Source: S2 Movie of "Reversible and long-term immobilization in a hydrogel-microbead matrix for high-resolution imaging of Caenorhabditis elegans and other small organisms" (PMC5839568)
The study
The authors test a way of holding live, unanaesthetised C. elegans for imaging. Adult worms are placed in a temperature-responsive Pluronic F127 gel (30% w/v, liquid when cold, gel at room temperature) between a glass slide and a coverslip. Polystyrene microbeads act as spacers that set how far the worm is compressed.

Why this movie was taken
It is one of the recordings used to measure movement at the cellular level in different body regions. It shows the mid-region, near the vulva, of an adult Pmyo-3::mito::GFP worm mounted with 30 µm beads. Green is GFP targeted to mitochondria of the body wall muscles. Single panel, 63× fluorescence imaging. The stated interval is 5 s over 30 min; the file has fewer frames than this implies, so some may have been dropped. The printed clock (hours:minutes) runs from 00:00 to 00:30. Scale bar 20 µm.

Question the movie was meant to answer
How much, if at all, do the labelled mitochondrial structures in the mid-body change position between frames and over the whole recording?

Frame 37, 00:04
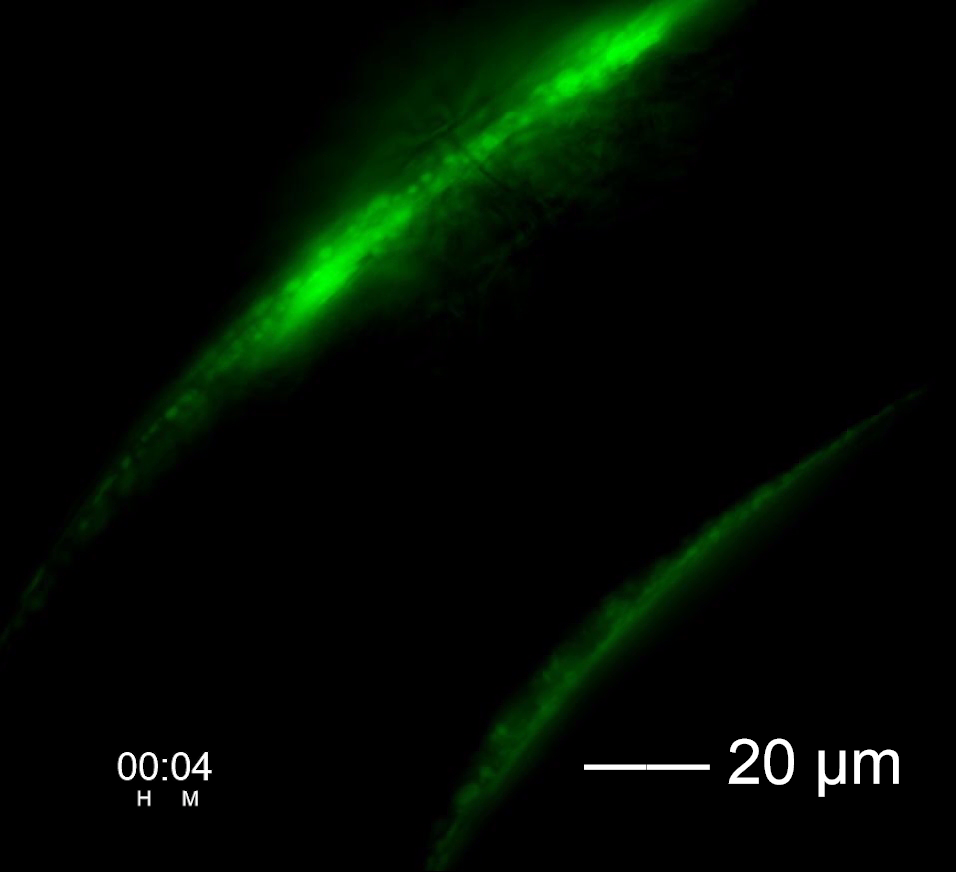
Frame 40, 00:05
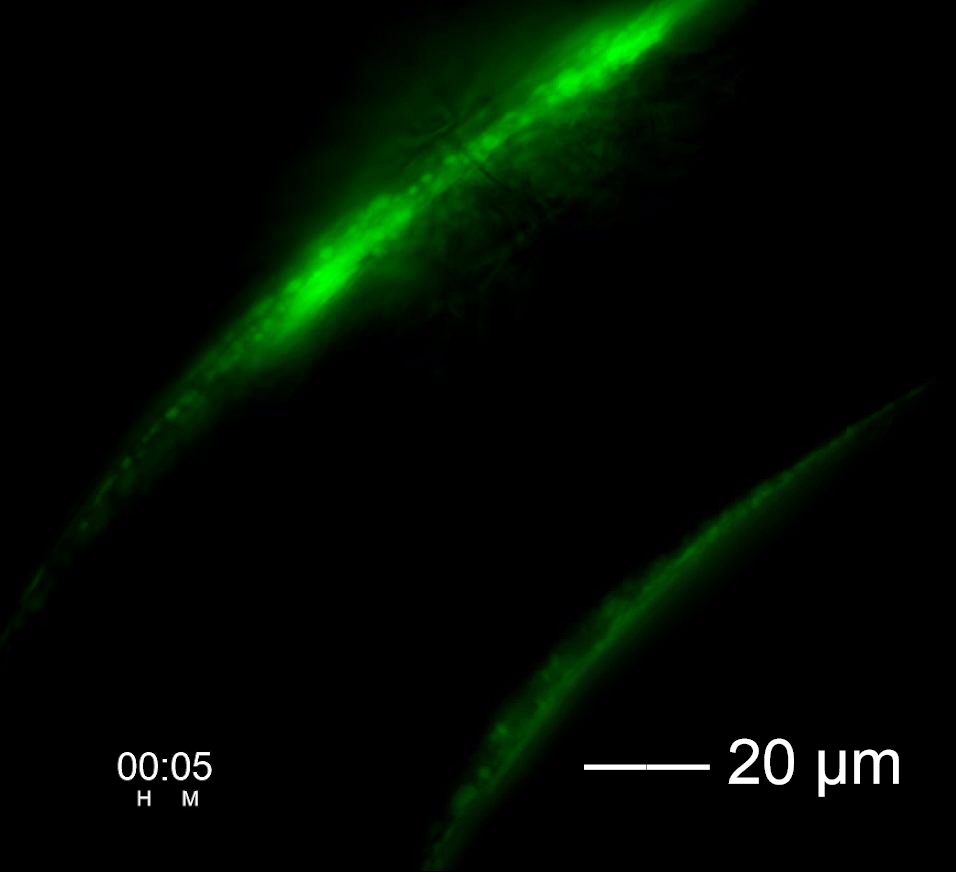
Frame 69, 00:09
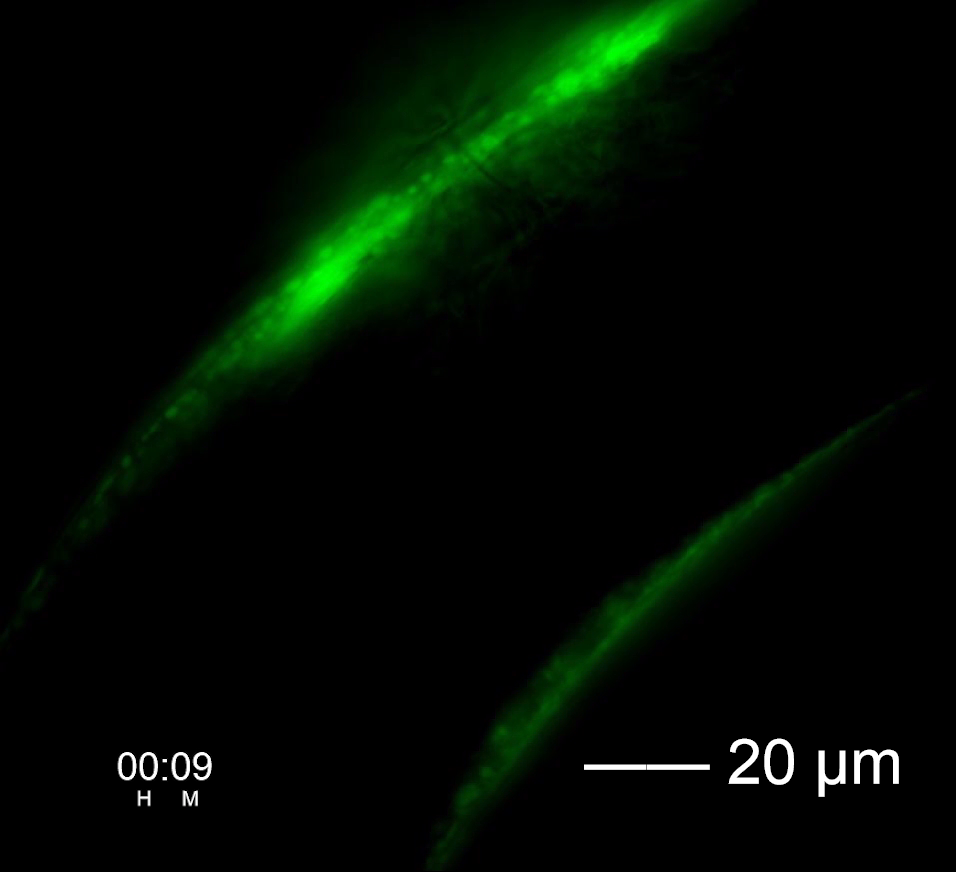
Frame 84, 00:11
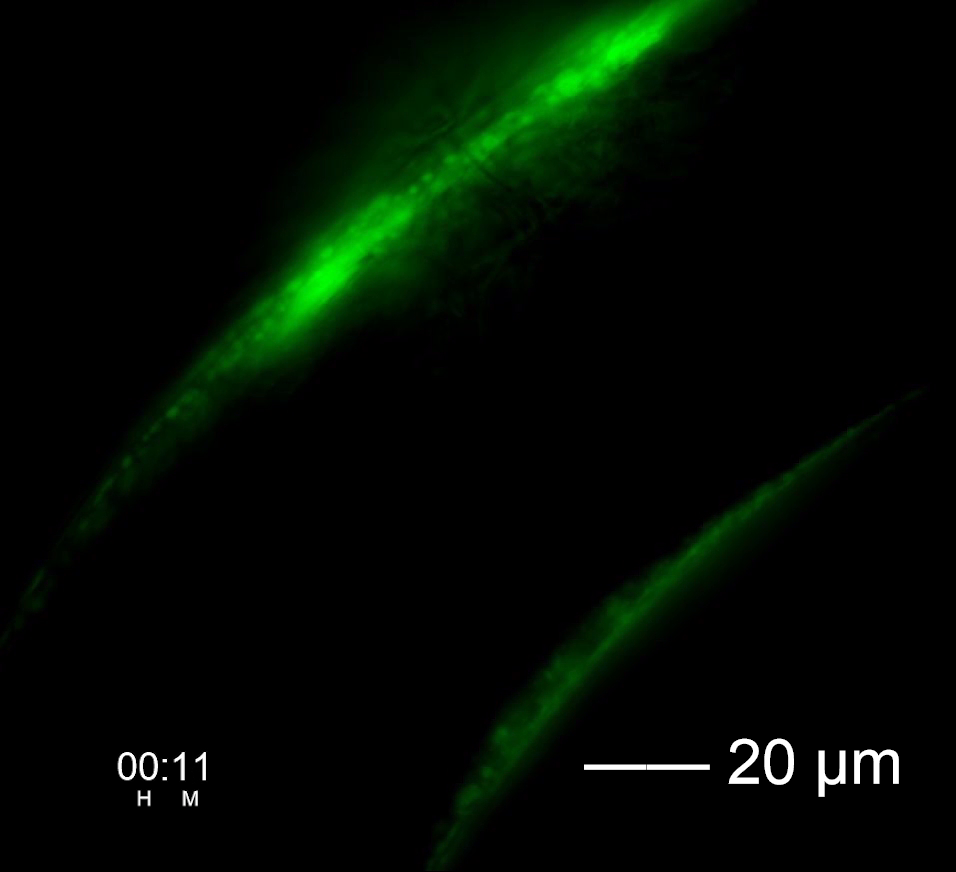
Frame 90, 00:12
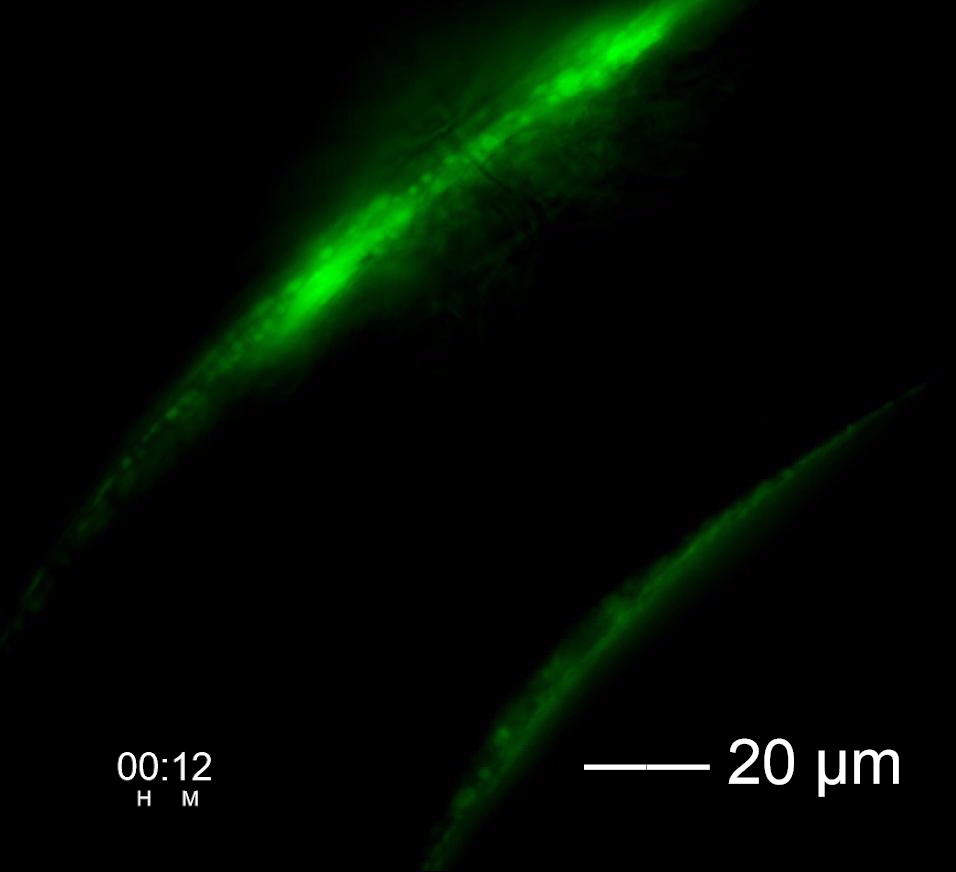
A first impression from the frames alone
Fast-in, slow-out inward displacement of one flank recurs four times, every 6 to 7.5 minutes. Seen in the frame-by-frame notes: at about 00:05, 00:12, 00:19 and 00:25 this band moves inward by 0.2-0.5 µm within one or two images, then relaxes over one to two minutes or longer. The vulva-side band edges inward by only about 0.1 µm, so the worm is not sliding as a whole. Known: locomotor bends take seconds and the defecation rhythm of fed worms is about one minute, so neither fits this interval. Inference: a slow internal event (ovulation, embryo shift, gut emptying slowed by confinement, or a periodic escape attempt) may briefly unload a flank that the gel otherwise holds. The sawtooth shape would suit quick volume loss followed by slow refilling or viscoelastic recoil of the gel. The strongest rival is a focus step followed by thermal or mechanical focal drift, which could have the same shape. Four events are too few to prove a rhythm.

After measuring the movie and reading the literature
Held worm's flank snaps inward four times
In one worm held in gel, one side of the mid-body snapped inward by about half a micrometre four times in half an hour and then eased back over minutes by between about half and all of the distance; what caused it is not known.

What could not be tested comes first. There is one worm, no second mid-body movie, no dead-worm or bead control, and the gut and gonad are black in this label. The cause is therefore unknown.

What is seen is clear. A worm pressed between glass plates in gel is quiet for most of 30 minutes. Four times, the flank opposite the probable vulva moves quickly towards the body axis. All four events exceed four robust standard deviations in all five overlapping lower tiles, with no other detections; the upper tiles give one detection in 16. Onsets are at frames 39, 88, 145 and 188, sizes 0.36-0.58 µm, rises 8-24 s. The return is slower and uneven: after 120 s between 46% and 81% is recovered, after 280 s between 56% and 116%. The first reader's observation is right, but clean recovery in one to two minutes is not.

The movie appears to be registered in software: both flanks share steps of just under a pixel that cancel several micrometres of drift. The vulva flank is thus held still by processing. The changing distance between flanks survives this. Whether the vulva flank also moves is unresolved: its onset excess is not significant when summed, but its drift slows after three of four events (p 0.04). That may mean both sides widen again, or that the mount itself shifted.

Focus is an unlikely explanation. The upper flank keeps its sharpness within 1% at all four events, and L3 and L4 mitochondria keep their pattern while shifting two to four pixels. Against this, tile L2 loses 3-9% sharpness every time and the lower-left end matches poorly, so depth changes too. I give real deformation 0.85.

A worm's effort elsewhere, followed by creep of body and gel, is my leading guess (0.4, inferred). The lower flank lengthens in two of four events, but no-event controls reach 0.2%, so this support is weak. A change in coverslip gap or temperature (0.2) and an internal volume change (0.2) remain. Fed defecation, at 50-60 s, is too fast.

Spacing of 6-7.6 min is more even than chance by tests picked afterwards (p 0.014-0.038); three intervals are no rhythm. The other movies cannot decide: an injected copy was recovered in 0 of 16 trials in S1 and 3 of 16 in S3.

The source already mentions pulsating residual muscle motion and Fig 4I plots only mean steps. What is new is the timing and shape of four events in one worm: a modest, well-measured example of a known kind.

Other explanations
1) Focus step then drift (0.06). For: L2 sharpness loss 4 of 4; lower-left decorrelation. Against: upper flank sharpness unchanged in 4 of 4, L3/L4 puncta keep pattern while shifting 2-4 px. No independent focus reference.
2) Registration or stage slip (0.03). For: the movie does appear registered. Against: lattice steps move both flanks alike and are no more frequent in the return phase (10 of 52 frames against 43 of 146).
3) Coverslip gap, objective coupling or room temperature cycle (0.2, within deformation). For: shape, 6-8 min spacing, temperature-responsive gel, and whole-field drift slowing after 3 of 4 events (p 0.04), which could equally be both flanks widening. Against: no step in upper-flank focus. Not excluded.
4) Defecation programme. Fed period 50-60 s (PMC4657007) is too fast; an unfed, confined worm was not tested.
5) Ovulation, embryo shift, egg laying or gut emptying (0.2 together with other volume events). Gonad and gut are black in this label; neither supported nor excluded.
6) Restraint-induced sleep-wake bouts (PMC6834590): compatible timescale only; no test.
7) Chance spacing: random placement gives p 0.014-0.038 in tests chosen afterwards; not a rhythm claim.

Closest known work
Nearest: PMC5839568 (source, opened): same movie, states pulsating residual motion of muscle in general. Left as new: timing, shape, size and one-sidedness of four discrete events in one worm, and the registration steps. PMC3536676 (opened, passages): bead-immobilised worms, a head neuron tracked every 10 s for 1 h; reports mean step size, not events, in passages read. PMC6834590 (opened, passages): restrained adults, quiescent bouts of 1.3 min in 50 µm channels; whole-animal activity, not flank displacement. PMC2834598 (opened, passages): swimming worms with minutes-long quiescence. PMC4657007 (opened, passages): defecation contractions every 50-60 s. PMC7340503 (opened, passages): oocyte passage about 5 min; no body-wall displacement in passages read. Nine searches of titles and abstracts found no report of this waveform; that is weak evidence of absence.

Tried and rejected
Jitter as event source: rejected. Focus: disfavoured, not closed. Local shortening of the lower flank: not seen, but strain resolves in only 2 of 4 and controls reach 0.2%. Upper flank moving in: only a one-frame excess, sum not significant. Drift against flank speed: no overall correlation outside jumps (0.00), 0.19 overall, yet slower drift in the return phase. Full recovery in one to two minutes: not supported, 0.46-0.81 at 120 s. Repeat in S1/S3: injected signal not recoverable. Interior at high gain: black. First clock reading used a wrong crop, fixed in a check.

